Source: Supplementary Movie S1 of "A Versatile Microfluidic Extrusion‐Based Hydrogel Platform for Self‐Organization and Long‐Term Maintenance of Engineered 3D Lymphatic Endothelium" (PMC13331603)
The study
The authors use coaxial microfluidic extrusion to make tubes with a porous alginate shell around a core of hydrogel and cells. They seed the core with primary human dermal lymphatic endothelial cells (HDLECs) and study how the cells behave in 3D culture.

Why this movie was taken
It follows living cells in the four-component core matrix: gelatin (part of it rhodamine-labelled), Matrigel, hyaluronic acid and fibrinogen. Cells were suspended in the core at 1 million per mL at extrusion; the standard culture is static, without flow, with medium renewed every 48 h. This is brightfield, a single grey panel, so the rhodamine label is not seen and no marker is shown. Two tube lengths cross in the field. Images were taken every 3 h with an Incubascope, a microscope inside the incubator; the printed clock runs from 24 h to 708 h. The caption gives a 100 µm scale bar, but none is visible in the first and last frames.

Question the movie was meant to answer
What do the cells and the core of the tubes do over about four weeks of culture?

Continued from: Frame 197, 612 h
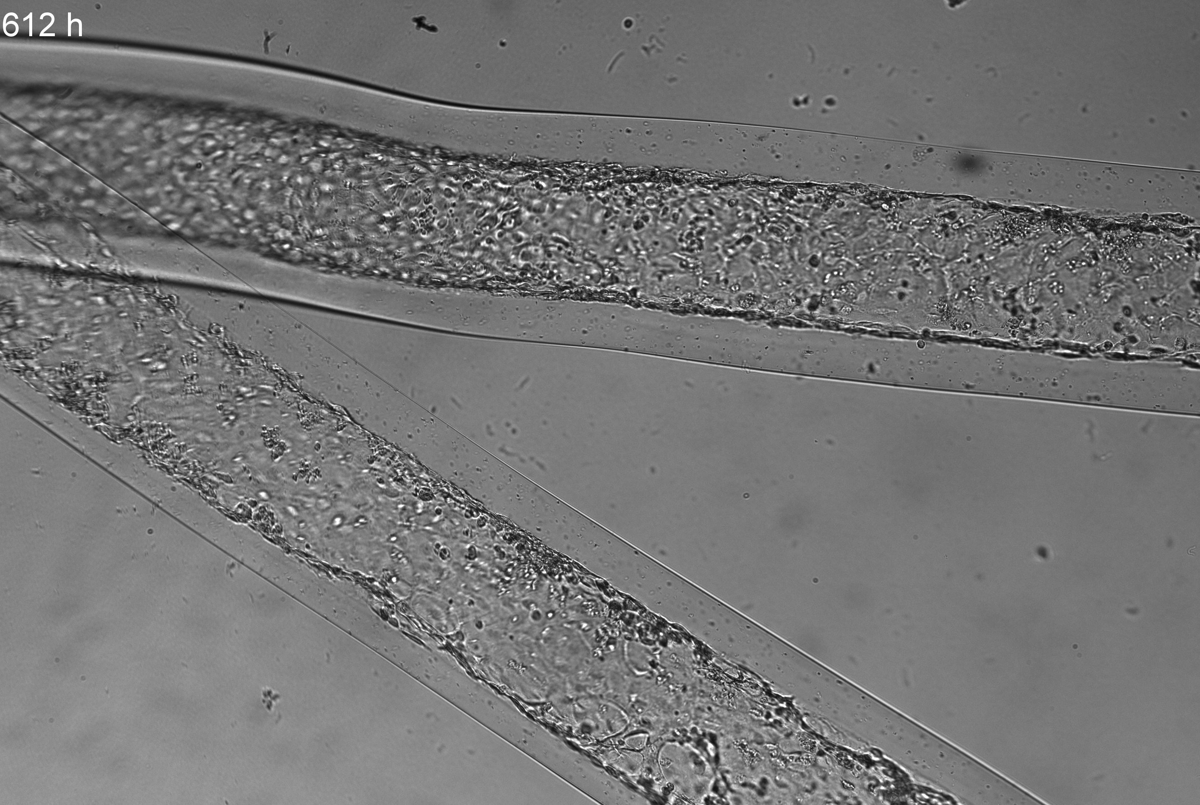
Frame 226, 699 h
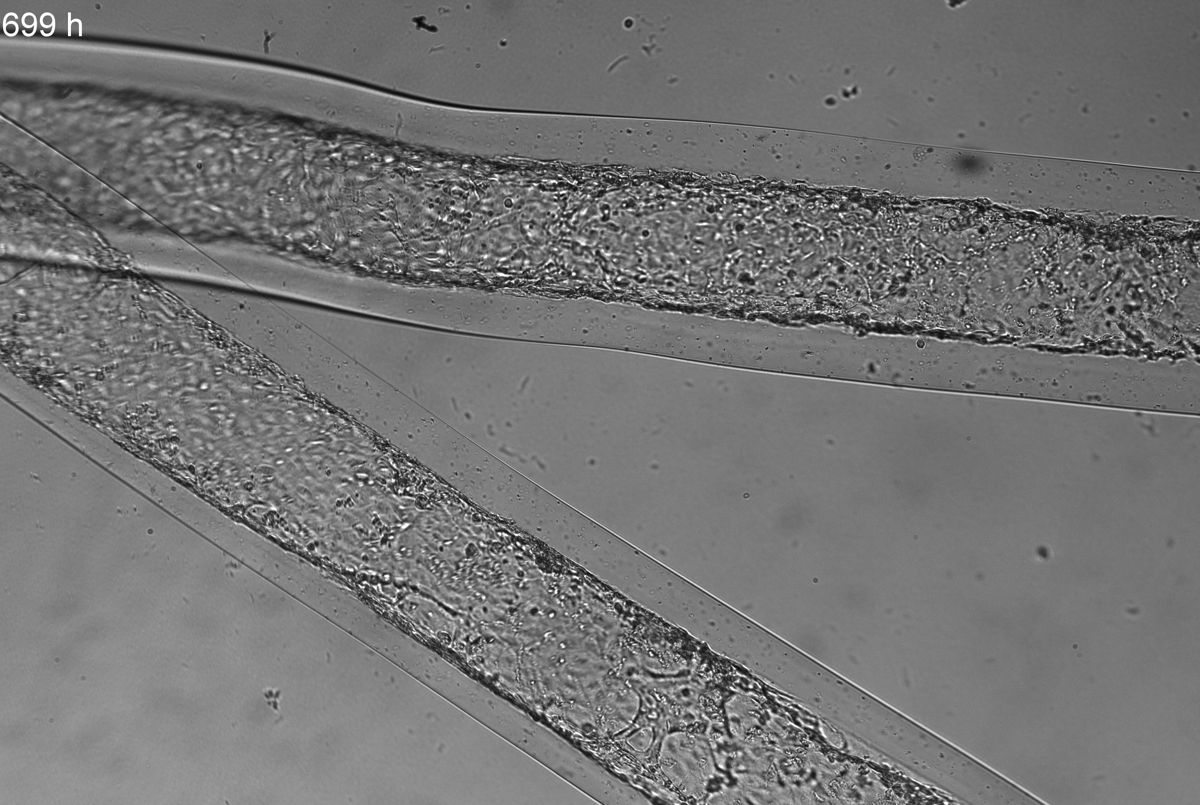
The endothelial cells are still consolidating the wall in the fourth week, and part of the interior holds as linked cords. In the oblique tube near the crossing, the ragged upper border becomes a continuous band of aligned cells by about 669 h and stays so. The bulging cluster on the opposite border flattens into the row. The two rosettes stop being distinct; a granular group remains in mid-core until about 684 h and then disperses, so their cohesion was temporary.

Farther down, the rounded patch under the beaded arc and the small loop toward the lower wall stay recognisable from 612 h to 699 h while the cells around them shift. They are among the longest-lived structures seen inside the core. Between about 678 and 699 h another rounded patch becomes outlined beside the upper border. A thin strand leaving the lower wall lasts from about 669 h, longer than many earlier bridges. Cells probably pull through junctions and actomyosin, gathering into cords as the softened matrix yields; the patches could be thinned gel or gaps in a sheet, not necessarily lumens.

In the other tube, spread cells form a finer, more even mesh with fewer dark clumps, though focus contributes. The whorl at its bend around 654 h is transient. Core width remains nearly unchanged.

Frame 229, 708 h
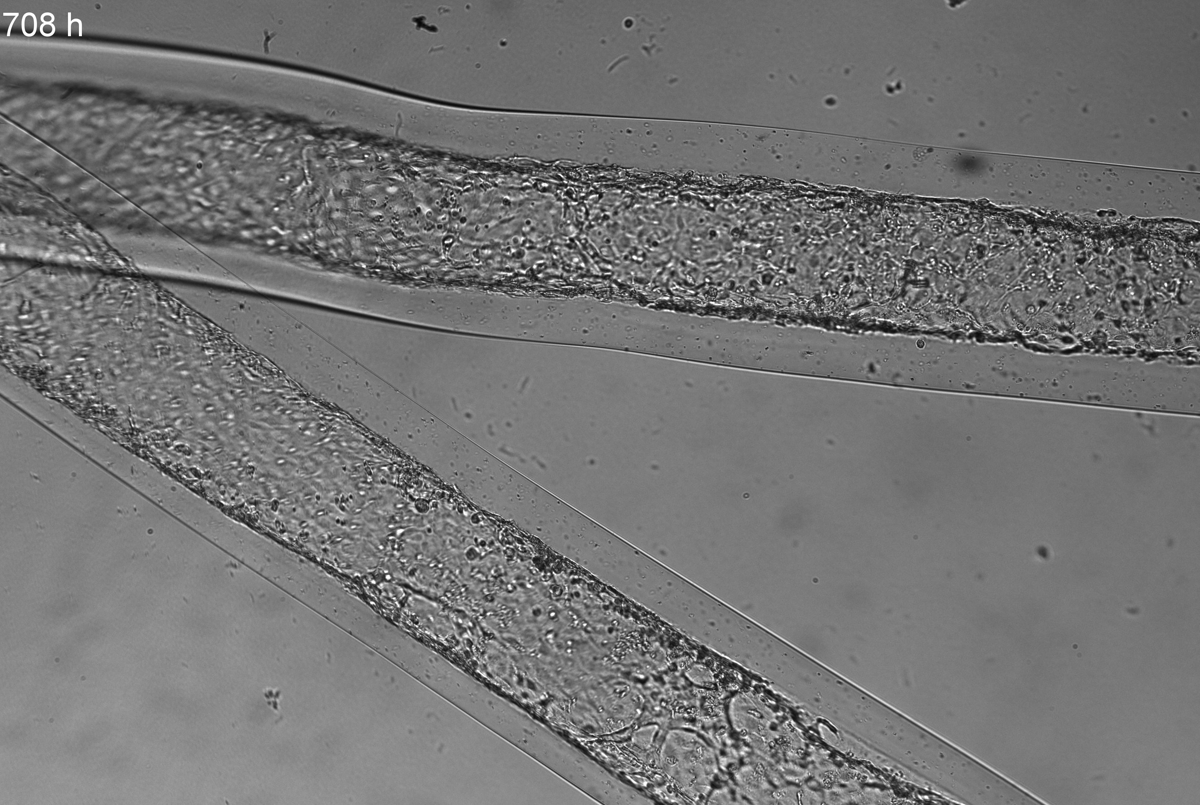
The endothelial cells end nearly a month of static culture still anchored along the wall and still remodelling the core, so they have reached a dynamic balance rather than a finished network. Far down the oblique tube, the cords seen at 699 h last but change shape: the arcs nearer the lower wall shift and open, while the rounded patch beside the upper border stays outlined by a darker, smoother margin. The cells probably slide along one another and pull through junctions as weak matrix anchors yield. The strand from the lower wall also persists, making it one of the longer-lived links.

Elongated cells still band the upper border near the crossing. In the other tube, crosswise lines at the bend sharpen again, though focus may contribute, and a thin strand partly spans the core farther along.

Across the movie, cells line the wall without collapsing the core. Both tubes end about 8–9% narrower than at 24 h and the core roughly 6–10% narrower, but most of this came in the first days and the shell thinned as well, so cell traction need not be the cause. Continued movement shows that many are alive, but brightfield cannot establish a lumen, barrier function or the fate of the rounded cells.

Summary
Lymphatic endothelial cells grip a protein-rich core through adhesions, while the alginate shell offers almost nothing to hold and acts as a boundary. At 24 h many cells had spread into an open, branched meshwork, and border rows were dense in the oblique tube but patchy in the other. By 114 h most early bridges were lost and elongated cells lined more of the border. The sparse tube caught up by 255 h, probably by migration and proliferation, although no division could be identified.

From then to about 609 h, most clumps and strands inside the core formed, moved and dispersed over hours to days, while wall rows lasted and gaps refilled (348–354 h). A few arrangements held longer: an oval near the crossing (about 126–240 h) and a curved edge in the other tube (about 330–363 h). One cluster left the lower wall after 582 h and crossed into mid-core within a day. This fits cells pulling on weak anchors inside and holding firmer ones at the edge. Aligned bands formed on the oblique tube's upper border from about 492 h, thinned at 582 h and recovered. Far down that tube, cells linked around rounded patches, recognisable from 612 to 708 h.

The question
The movie answers this partly. It clearly shows cells spreading early (24 h), covering much more of the core and extending the border rows (24 versus 255 h), and still rearranging at the end. The core's fine pattern changes greatly between frames three hours apart up to 708 h, while the shell's hardly changes, so many cells survive four weeks without flow. The shell shows no clear invasion.

The core stays continuous and never collapses. Both tubes narrow by about 6% by 114 h and 8–9% by 708 h; the core narrows by roughly 6–10%, and the shell thins too. Brightfield alone does not report the matrix, but a companion recording of rhodamine-gelatin in the same tubes does. In the sparse tube its core signal falls steadily to about half by 234 h, a third by 312 h and a fifth by 354 h, then levels off. This supports gelatin loss behind the softening inferred here, though there is no cell-free control and bleaching or leakage could contribute. Other dermal lymphatic endothelial cultures rely partly on matrix metalloproteases to sprout in gelatin gels (PMC12516055). The movie cannot show whether the core became hollow, whether cells form a sealed endothelium or keep lymphatic identity, or which round cells died.

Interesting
First, the cords around rounded patches in the oblique tube (612–708 h) outlast most other interior structures. They may be late capillary-like organisation, or a sheet opening over thinned gel. I am confident of the outlines and their persistence but unsure of lumens. Confocal sections with VE-cadherin, PROX1 and laminin, plus dextran filling, would decide.

Second, rhodamine-gelatin specks in the companion recording coincide with granular clusters and wall cells around 204–312 h. Cells may be internalising gelatin fragments, or dying cells may hold them. I am fairly sure of the coincidence, not of uptake. Lysosome and viability stains with confocal imaging, with and without a protease inhibitor, would separate these.

Third, much of the narrowing comes in the first day, in both tubes and in the nearly cell-free shell. Alginate settling in medium is the simplest explanation, and cell traction on the core may add to it. Confidence in the narrowing is good, in its cause low. Cell-free tubes and myosin-inhibited cultures would test it. The crosswise lines at the other tube's bend (from 492 h, faded by 606 h, sharp again at 708 h) remain unexplained: they could be circumferential cells, gel wrinkles, or an optical effect where the tube leaves focus.

